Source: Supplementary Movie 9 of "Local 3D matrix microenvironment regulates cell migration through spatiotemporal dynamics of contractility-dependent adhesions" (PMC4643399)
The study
The authors polymerise rat tail collagen at different temperatures to make 3D gels of different architecture, and film how human foreskin fibroblasts (HFFs) adhere and migrate inside them.

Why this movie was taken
It is part of the tests of the role of myosin II contractility in 3D migration. One HFF expressing EYFP-paxillin (an adhesion protein) is inside an FB16 gel (3 mg/ml collagen polymerised at 16 °C, containing bundled fibrils). Blebbistatin, a myosin II inhibitor, is added at 25 µM during the film; the caption says the time point is indicated, but no label is visible in the first or last frame. Left panel: paxillin green, fluorescent collagen red (overlap yellow). Right panel: paxillin alone, white. Frames are 5 min apart, 5 h in total; many file frames are repeats. The stage was moved during imaging and the images realigned, so the black borders and the edge of the imaged field are not biological. Scale not given.

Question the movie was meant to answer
What, if anything, changes in the cell's shape and movement and in the surrounding collagen after blebbistatin is added?

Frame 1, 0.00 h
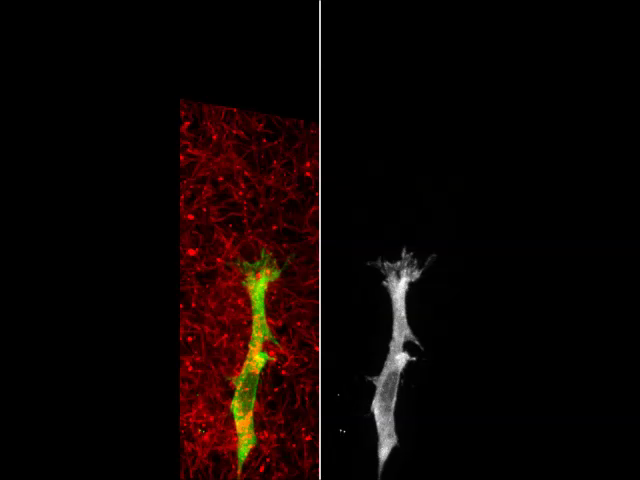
A human fibroblast sits inside a network of bundled collagen fibrils that it must grip, pull and squeeze through to move. Normally, actin polymerisation extends protrusions, integrins bind collagen at their tips, and paxillin joins the adhesion complexes linking integrins to actin. Myosin II then pulls on that actin, tensioning the adhesions, drawing fibrils toward the cell and helping to bring the nucleus and tail forward. Blebbistatin blocks myosin II's force-producing step but leaves actin polymerisation possible, so the experiment asks which of these activities depend on contractility.

The cell is already strongly polarised, and with no drug label showing it is probably still untreated. One end fans into several thin protrusions carrying streaks of paxillin, probably adhesions aligned along fibrils, while the opposite end tapers to a tail. The nucleus, a paxillin-poor oval, lies well behind the fan, and short side spikes suggest further grips on the matrix along the body. Much of the EYFP-paxillin is diffuse, as expected for a large cytoplasmic pool. Collagen looks somewhat denser beside the cell than farther ahead, which could reflect earlier pulling or simply uneven gel. Collagen signal overlapping the body may be fibrils above or below it, or internalised material. A single frame cannot show movement or tension.

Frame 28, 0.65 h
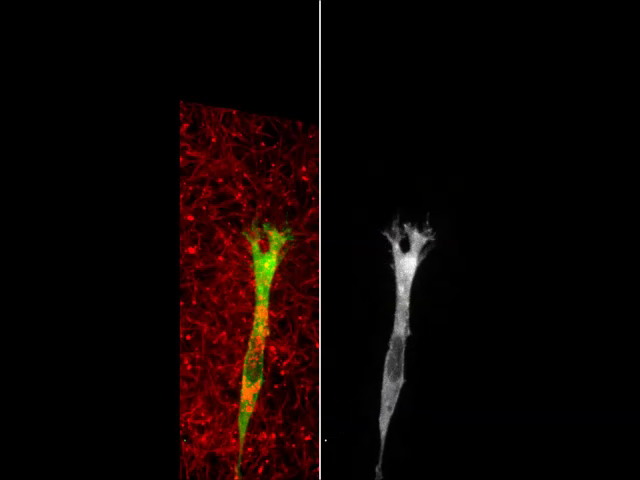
The fibroblast is migrating fan-first and pulling the gel in around its front as it goes. Collagen ahead shifts back toward the cell while collagen beside the stalk and body shifts forward, so the matrix converges on the leading end, by up to about a tenth of a nuclear length. This is the pattern expected when front adhesions transmit myosin II tension to fibrils. The nucleus advances several times farther than that, about as far as the front, so the migration is real.

The leading end splits into two main arms around a gap, each tipped with fine paxillin-bearing protrusions, probably because adhesions grip separate fibrils on either side of a pore or bundle.

The side spikes retract one after another as the nucleus advances, leaving a smoother spindle, while the rear narrows and trails a thin tail. This fits grips being released along the flanks while the tail still holds on. No drug label is visible, so this is probably pre-blebbistatin behaviour.

The collagen-positive clusters travel with the nucleus, which now favours internalised or cell-bound collagen over fixed fibrils lying above or below the cell.

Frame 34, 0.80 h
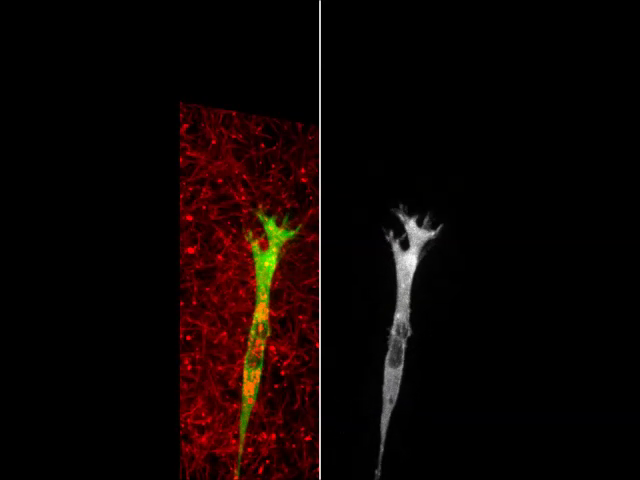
The fibroblast commits to one arm of its forked front while its nucleus keeps moving forward. The right-hand arm lengthens and splits into several pointed, paxillin-bearing branches, whereas the left arm loses its thin veil and is left with short, spiky tips. This suggests that new adhesions on one side are supporting actin-driven advance while those on the other fail to strengthen.

A flank spike stays in place relative to the gel as the nucleus comes level with it, as expected of a local grip on collagen. There the paxillin-poor area now looks pinched, with a smaller compartment ahead of the main oval. The nucleus may be squeezing a lobe through a tight pore, but a vacuole or collagen-filled compartment ahead of it is also possible, because collagen signal sits inside.

The tail thins but remains attached. Collagen ahead of the cell is still drawn slightly back toward the front and collagen beside the stalk slightly forward, so the cell keeps pulling on its matrix. Continued pull and nuclear advance give no sign yet of lost contractility.

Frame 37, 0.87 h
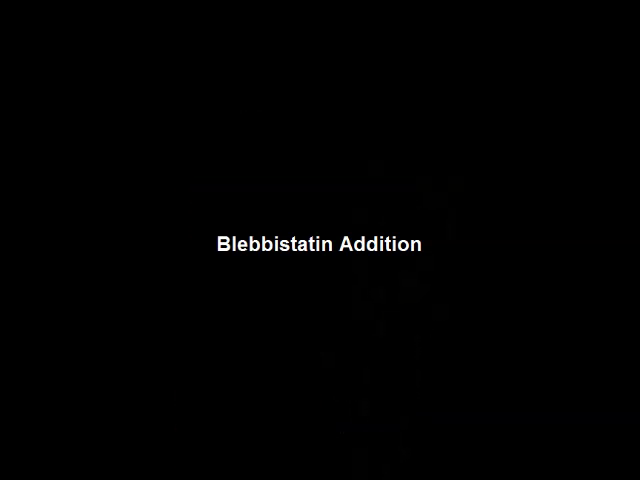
The fibroblast now meets blebbistatin: the title card marks the drug's addition, so everything seen so far was untreated. The card hides the cell, and its last view before the card shows no change, so no response can be read yet.

That view is the baseline: a forked, branching front, a nucleus advancing behind it, a thin tail still attached, and collagen being drawn steadily toward the front. Blebbistatin holds myosin II in a state that binds actin only weakly, and in other cells tension typically falls within minutes, though diffusion through the gel may delay this. Actin polymerisation can continue.

If myosin II produces that pull, the inward drift of fibrils should stop after the card and the gel should relax away from the cell. If it moves the body, the nucleus should slow and the tail should fail to retract while the front keeps extending or branching. Continued coordinated advance would argue that the remaining contractility, or actin growth alone, is enough.

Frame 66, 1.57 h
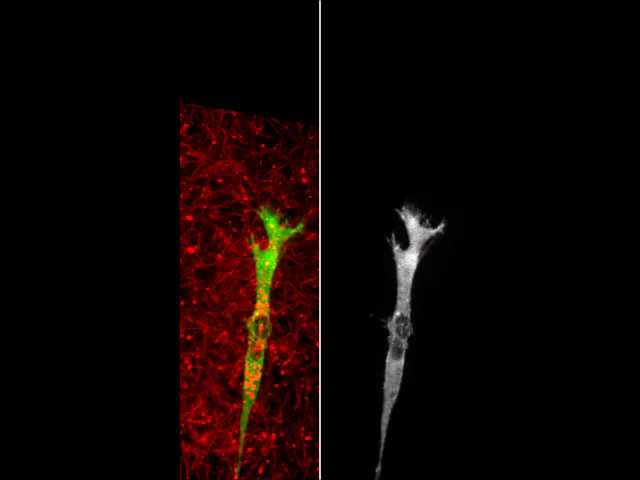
The fibroblast has been given blebbistatin but, in its first view after the card, still keeps its polarised shape: a forked front, an elongated body and a long tapering tail. This view probably follows the last untreated one by only about 5 min, because the distinct images add up to the stated 5 h only if the card stands for a single interval. The unchanged layout therefore shows only that the drug has no instant effect; it may not have acted fully yet.

The front still carries fine, paxillin-bearing tips on both arms, with the right-hand arm dominant. Two paxillin-poor compartments sit in line, separated by a constriction. The forward one, beside the flank spikes, has enlarged while the rear one has shortened, as if a nuclear lobe is being squeezed through a pore, but the strands and collagen signal inside keep a vacuole plausible. The nucleus has not stalled if this reading is right.

The surrounding fibrils show no recoil. They have converged a little further on the front, at about the same rate as before the card, so the cell is still pulling.

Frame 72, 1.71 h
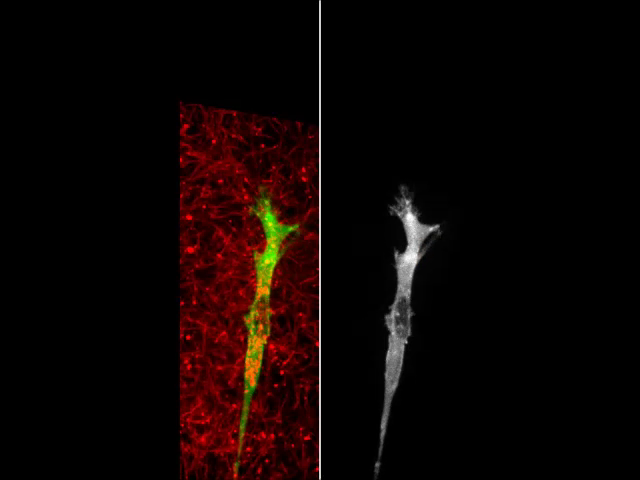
The fibroblast is still moving its nucleus forward after the blebbistatin card, apparently through a tight spot. The rear paxillin-poor compartment shrinks as the forward one lengthens, until the constriction nearly disappears and one elongated oval remains, shifted toward the front. This passage of contents favours a nucleus squeezing through a pore over the vacuole I had kept open, though without a nuclear marker it isn't proven.

The front advances by a similar distance: the leading branch extends and frays into fine paxillin-bearing tips, while the left arm shortens to a stub. The flank spike persists, then is lost as the nucleus passes. The tail end stays put, so the cell is advancing against an anchored rear.

Actin-driven protrusion is clearly intact. Nuclear movement suggests either that myosin II isn't yet fully blocked, or that residual tension, microtubule motors or other forces suffice. Collagen landmarks hardly move, so there is still no sign of large-scale gel relaxation.

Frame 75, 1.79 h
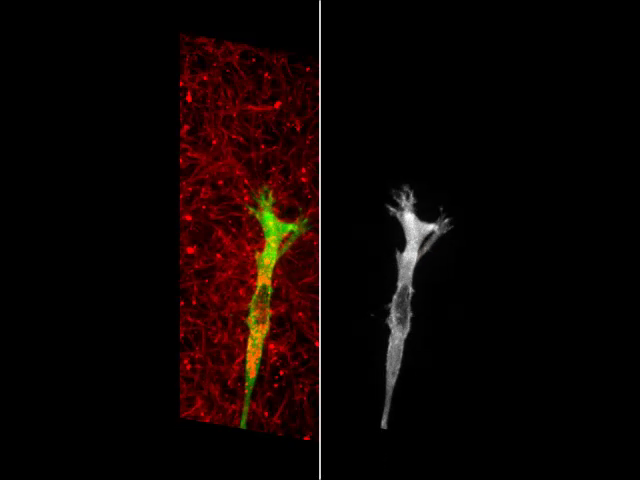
The fibroblast is now spreading sideways at its front rather than pushing further ahead. The leading branch makes almost no net advance but resolves into separate paxillin-bearing fingers, while the side arm on the right, which ended in a single point, extends and splits into several fine tips. Actin-driven protrusion is evidently still active. Weaker myosin II tension could favour such branching, but this forked front was branching before the drug, so the effect isn't established.

The nucleus continues to move toward the front, shifting against the surrounding collagen and becoming a smoother oval, as expected if it has cleared a tight spot. The collagen-positive clusters behind it shift forward too, so the body is not yet stalled.

The gel does not recoil. Collagen ahead of the cell moves slightly toward it in this one interval, about as fast as before the drug, which suggests that contractility persists. The tail now ends at the edge of the imaged field after a stage move, so its apparent shortening says nothing about retraction.

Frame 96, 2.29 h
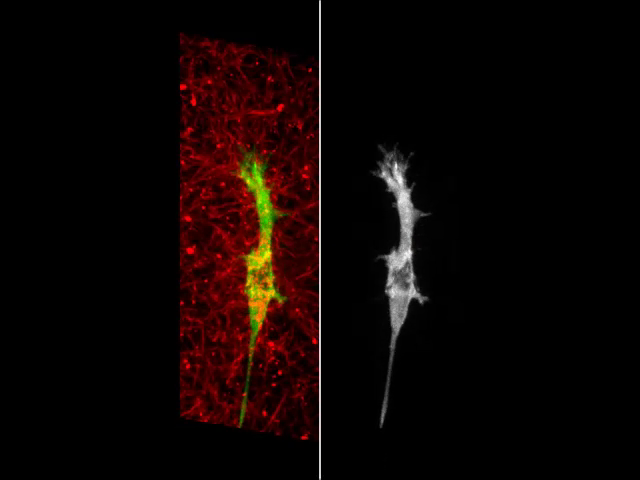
The fibroblast is still hauling on its matrix under blebbistatin while it gives up its side arm, pushes its main front onward and brings its nucleus along. Collagen ahead of the front is drawn back and inward, and collagen along the side-arm flank moves forward, in places by about a fifth of a nuclear length. Such convergence indicates continuing contraction, so the drug has probably not yet blocked myosin II fully. The arm shrinks to a spike lying along a fibril, and its lower strut detaches and withdraws, so those grips failed to mature. Fibrils beside it look wavier, perhaps buckled by the pull. The leading branch narrows into one long process, then pulls back slightly and re-fans into paxillin-streaked fingers with net advance.

The cell body changes more strikingly. New protrusions sprout beside the nucleus and persist, the flanks become broad and angular, and the nucleus shortens and widens as its advance slows. A local fall in cortical tension could release both, but with traction still present, entry into a roomier pore is equally possible, and flank spikes existed before the drug.

The rear body draws forward, leaving a longer, thinner tail that still reaches the field edge, suggesting incomplete tail release.

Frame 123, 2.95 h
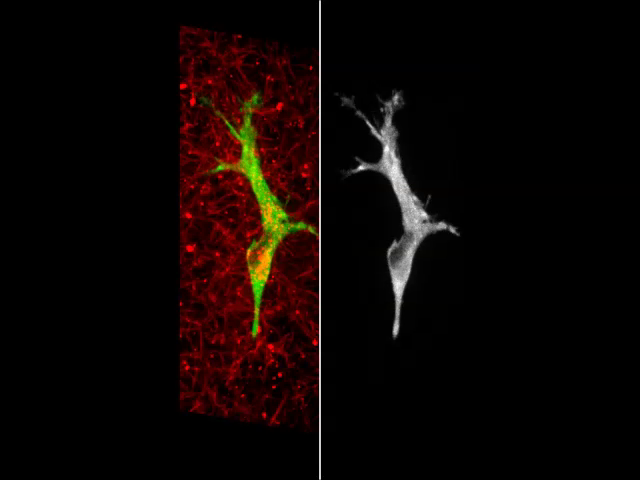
The fibroblast stops pulling its gel inward, and the stretched matrix begins to relax. Early on, flank collagen still creeps toward the front. Then, as the tail lets go about 70 min of imaging after drug addition, collagen behind the cell springs backward; soon afterwards collagen ahead starts drifting away from the front. Tail release unloads the rear, but the later reversal ahead fits a fall in myosin II tension.

The tail, anchored until now, shortens by about a quarter of the cell's length in 10 min, then retracts slowly with a bulbous end. Stored elastic tension could drive the snap, but residual myosin II remains possible. The nucleus makes one early advance, then nearly stalls and bulges to one side as traction fails; a tight pore could also hold it. Collagen-positive puncta spread forward past it, further favouring internalised, transported material.

The front now outruns the nucleus. A finger of the old fan extends into a lasting side arm, and the tip later splits, sending out a long, thin process. A fine process slides forward along the opposite flank, then a veil beside its base becomes a new branch. Some branching began while the gel was still being pulled, so lost tension is not its only explanation.

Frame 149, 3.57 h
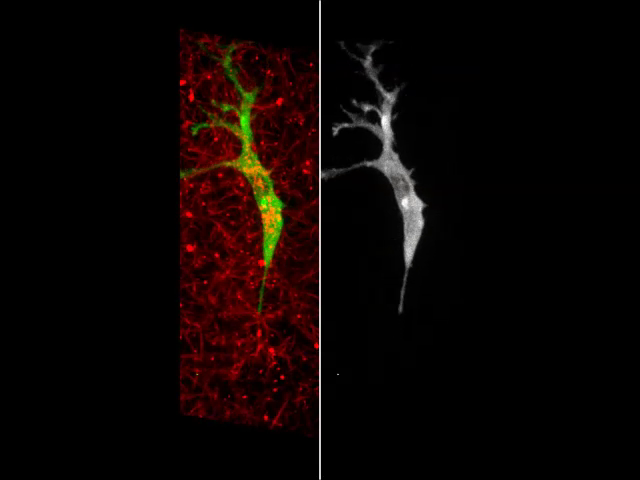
The fibroblast brings its nucleus forward again while the gel around it goes on relaxing. Collagen ahead of the cell drifts forward, away from it, and collagen behind drifts back, by up to about a tenth of a nuclear length, reversing much of the earlier inward pull. Contractile grip on the matrix has therefore fallen, yet blebbistatin has not blocked translocation.

The nucleus elongates around the bend, then slides past the old flank arm, which collapses to a stub early on. A compact paxillin-rich spot appears at the nucleus's leading edge and nearly holds its position in the gel while the nucleus moves past it, ending near the rear. It may be an adhesion, or cytoplasm pressed around a crossing fibril, that locally indents the nucleus.

The front becomes more branched: a faint veil resolves into a long leading process, while thin side arms lengthen, bend and fork. Actin-driven protrusion is clearly robust, with several branches coexisting.

The rear body narrows ahead of a thread-like tail whose end first lags, then retracts slowly, suggesting weak or delayed release. Forward drift of the recoiling matrix at the front could carry the body slightly, but the nucleus moves much farther than the fibrils; residual myosin II, membrane tension or microtubule motors could move it.

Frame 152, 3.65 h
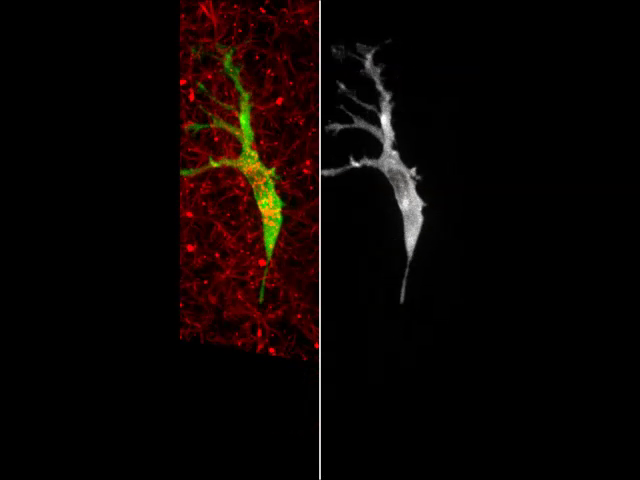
The fibroblast keeps translocating under blebbistatin, drawing its rear forward while its side arms reach outward. The tail tip pulls away from a star-shaped meeting point of collagen fibrils that it had been touching, and the rear body and its collagen-positive clusters shift forward with it. The fibrils stay in place with no visible recoil, so the tail was probably exerting little tension on them. Residual myosin II or elastic shortening could still be retracting it.

Two upper side arms lengthen and straighten, while a flare farther up the main stalk withdraws. The lowest arm gains a paxillin-rich knot, and the flank stub beside the nucleus becomes a small tuft, showing continued actin-driven branching. The nucleus shifts forward slightly, and the paxillin spot behind it becomes less distinct, which suits compressed cytoplasm or a weakening adhesion.

The front had been cropped by the imaged field, so its newly visible tips cannot be counted as growth.

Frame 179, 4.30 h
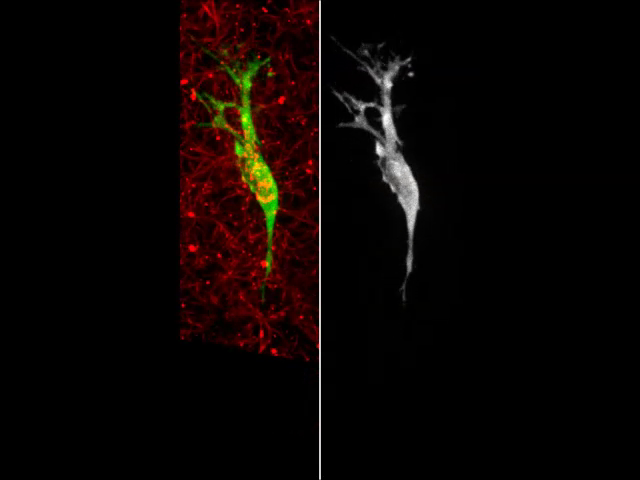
The blebbistatin-treated fibroblast keeps creeping forward between a restless front and a tail that makes no net progress, while its gel comes to rest. The last slow relaxation of collagen fades early in this interval; after that fibrils ahead, beside and behind the cell show neither pull nor recoil. The matrix is no longer being contracted, as expected with myosin II inhibited, and collagen-positive clusters shift forward more slowly than when the gel was under traction.

The tail pinches into beads and its end retracts a little. It then sends a thin, tapered tip backward along its old path, so the rear is protruding as well as letting go. The nucleus advances only slightly and is harder to outline.

The lowest arm collapses to a stub within about 10 min while its paxillin-rich knot briefly enlarges, so the knot did not stabilise it; the stub then shrinks away. Paxillin-positive specks remain briefly nearby, perhaps membrane remnants or parts of the arm still out of focus. The front splits in two; one branch grows long and thin, then collapses into a short, spiky fan, giving little net advance. The upper side arms become linked, or overlap, around a gap.

The paxillin spot behind the nucleus disappears early, and ruffles appear on the opposite flank from the lost tuft. Actin thus remains active, but most protrusions don't consolidate.

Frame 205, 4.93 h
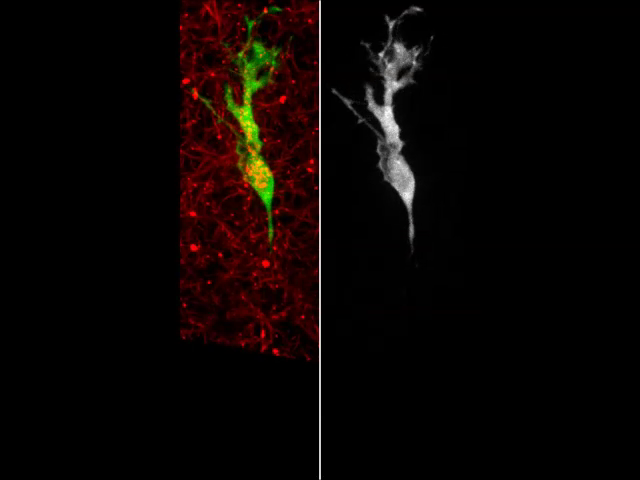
The fibroblast is advancing again late in blebbistatin treatment, with front extension and tail release resuming together. The tail end retracts past a fixed collagen cluster without visibly dragging it, so the grip that stalled it has given way, apparently with little tension on the fibrils. The body's rear follows, but the nucleus, still poorly outlined, advances only modestly.

The linked side arms resolve: one straightens into a long process that thins while its tip holds, and the other shortens into a thick, forked stub. The stalk beside it broadens, and collagen-positive puncta extend into it, probably as cytoplasm shifts forward. At the front, one thin process extends rapidly and persists; a broader veil then spreads behind its tip. A flank spike comes and goes.

Throughout, the gel barely deforms: fibrils neither converge on the cell nor spring back. Movement without measurable matrix contraction fits blocked myosin II, and in synthetic fibre matrices fibroblasts given a similar blebbistatin dose also stopped deforming their surroundings yet kept migrating, more slowly [PMC6414652]. Actin protrusion clearly suffices for exploration here; elastic retraction or residual myosin II may be moving the rear, though this is one cell.

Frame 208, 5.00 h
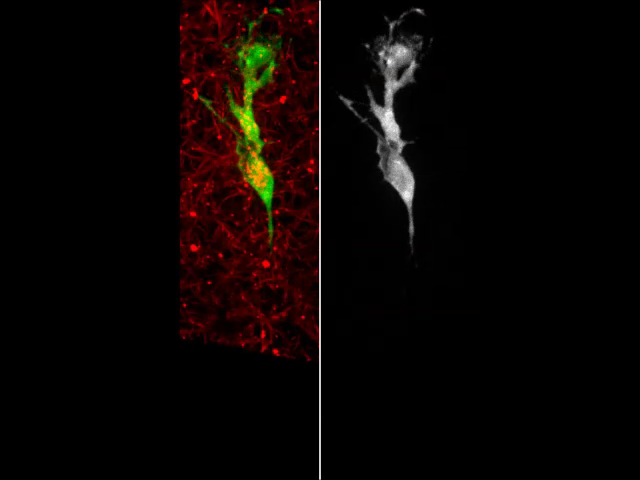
The fibroblast ends the film still remodelling its front, with its body and tail essentially in place over this last step. The veil behind the leading process swells into a larger, paxillin-bright lobe with a ragged fringe of specks and ruffle-like fragments, so cytoplasm is still flowing into a broad, irregular front; thickening or a shift in focus could add to the brightness. The leading process keeps its far tip while its base fades, because it is thinning or leaving the focal plane. The long side process shortens slightly from its end and the forked stub narrows to a point, while a new thin spike appears on the flank opposite the long process. Actin-driven protrusion and withdrawal therefore continue together under blebbistatin.

Two paxillin-poor patches sharpen near the bend; they may be vacuoles, nuclear lobes or crossing fibrils, so the nucleus's position remains uncertain. Collagen landmarks stay fixed even beside the withdrawing processes, so the cell is not visibly pulling on its gel, unlike before the drug. Overall, the treated cell lost its grip on the matrix yet kept migrating, with more branches and less coordination, but without a vehicle control this single cell cannot prove the drug caused the change.

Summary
A fibroblast moves through bundled collagen by extending actin-driven protrusions, gripping fibrils through paxillin-containing adhesions, and bringing its nucleus and tail forward, normally with help from myosin II. Before blebbistatin (0.00–0.80 h), the cell was a spindle with a forked, fan-like front; its nucleus kept pace, and collagen ahead and alongside was drawn steadily toward the front. The card appears at 0.87 h; because it takes up film but probably only one 5 min interval, later labels run ahead of imaging time. From 1.57 to 2.29 h the cell kept pulling the gel inward while its nucleus apparently passed a constriction and its body broadened. By 2.95 h the tail had snapped free, side branches persisted, the nucleus had nearly stalled and the gel had begun to relax. The nucleus advanced again by 3.57 h as the gel relaxed further. From about 3.9 to 5.00 h the gel was almost still, while protrusions extended and collapsed and tail retraction paused and resumed. The cell made net progress throughout.

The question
After blebbistatin the cell changed from a compact spindle with one forked front to a longer-tailed, then branched cell, ending with an irregular, ruffled front. It kept migrating, but front, nucleus and tail advanced less in step, and in the last 95 min of imaging the body advanced at about half its earlier speed or less. The collagen changed clearly: inward pull continued for about 70 min after addition, reversed into recoil around 2.6–3.6 h, and never resumed. Delayed loss of myosin II tension explains this best, as in fibre matrices where blebbistatin stops matrix deformation but leaves slower migration [PMC6414652]. The recoil began with tail release, which would also unload the rear. In the paper's blebbistatin plus mAb13 film, inward pull before addition likewise gave way to relaxation and then a nearly still gel, though that cell also lost β1-integrin grip. One cell, a 55 min baseline, branching beforehand and no vehicle control leave causation and the extent of inhibition unproven.

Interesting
1. Contraction outlasted drug addition by about 70 min, then ended within minutes of the tail's release. Slow drug entry into the gel, or tension held by an anchored tail, could explain the delay; confidence is high for the gel motion, moderate for the cause. Vehicle addition, laser-cutting tails without drug, and fluorescent beads for traction would separate them.

2. Migration continued for more than an hour with almost no gel deformation, and the tail then withdrew past a collagen cluster without moving it. Rear release may need little matrix pulling, driven by elastic recoil or residual myosin; confidence is high for the observation, low for the mechanism. Dose or washout experiments with traction measurement would help, since blebbistatin need not lower myosin phosphorylation.

3. Collagen-positive clusters travelled with the cell body, much farther than the surrounding fibrils, before and after the drug. The fibroblast may carry internalised collagen; I am fairly confident they are cell-associated, less so that they are inside. Lysosomal markers, 3D sectioning or a quenchable surface collagen label would test this. A paxillin-rich spot that nearly held its place as the nucleus slid past (about 3.57 h) could be an adhesion on a crossing fibril or squeezed cytoplasm; a nuclear marker with vinculin labelling would distinguish them.

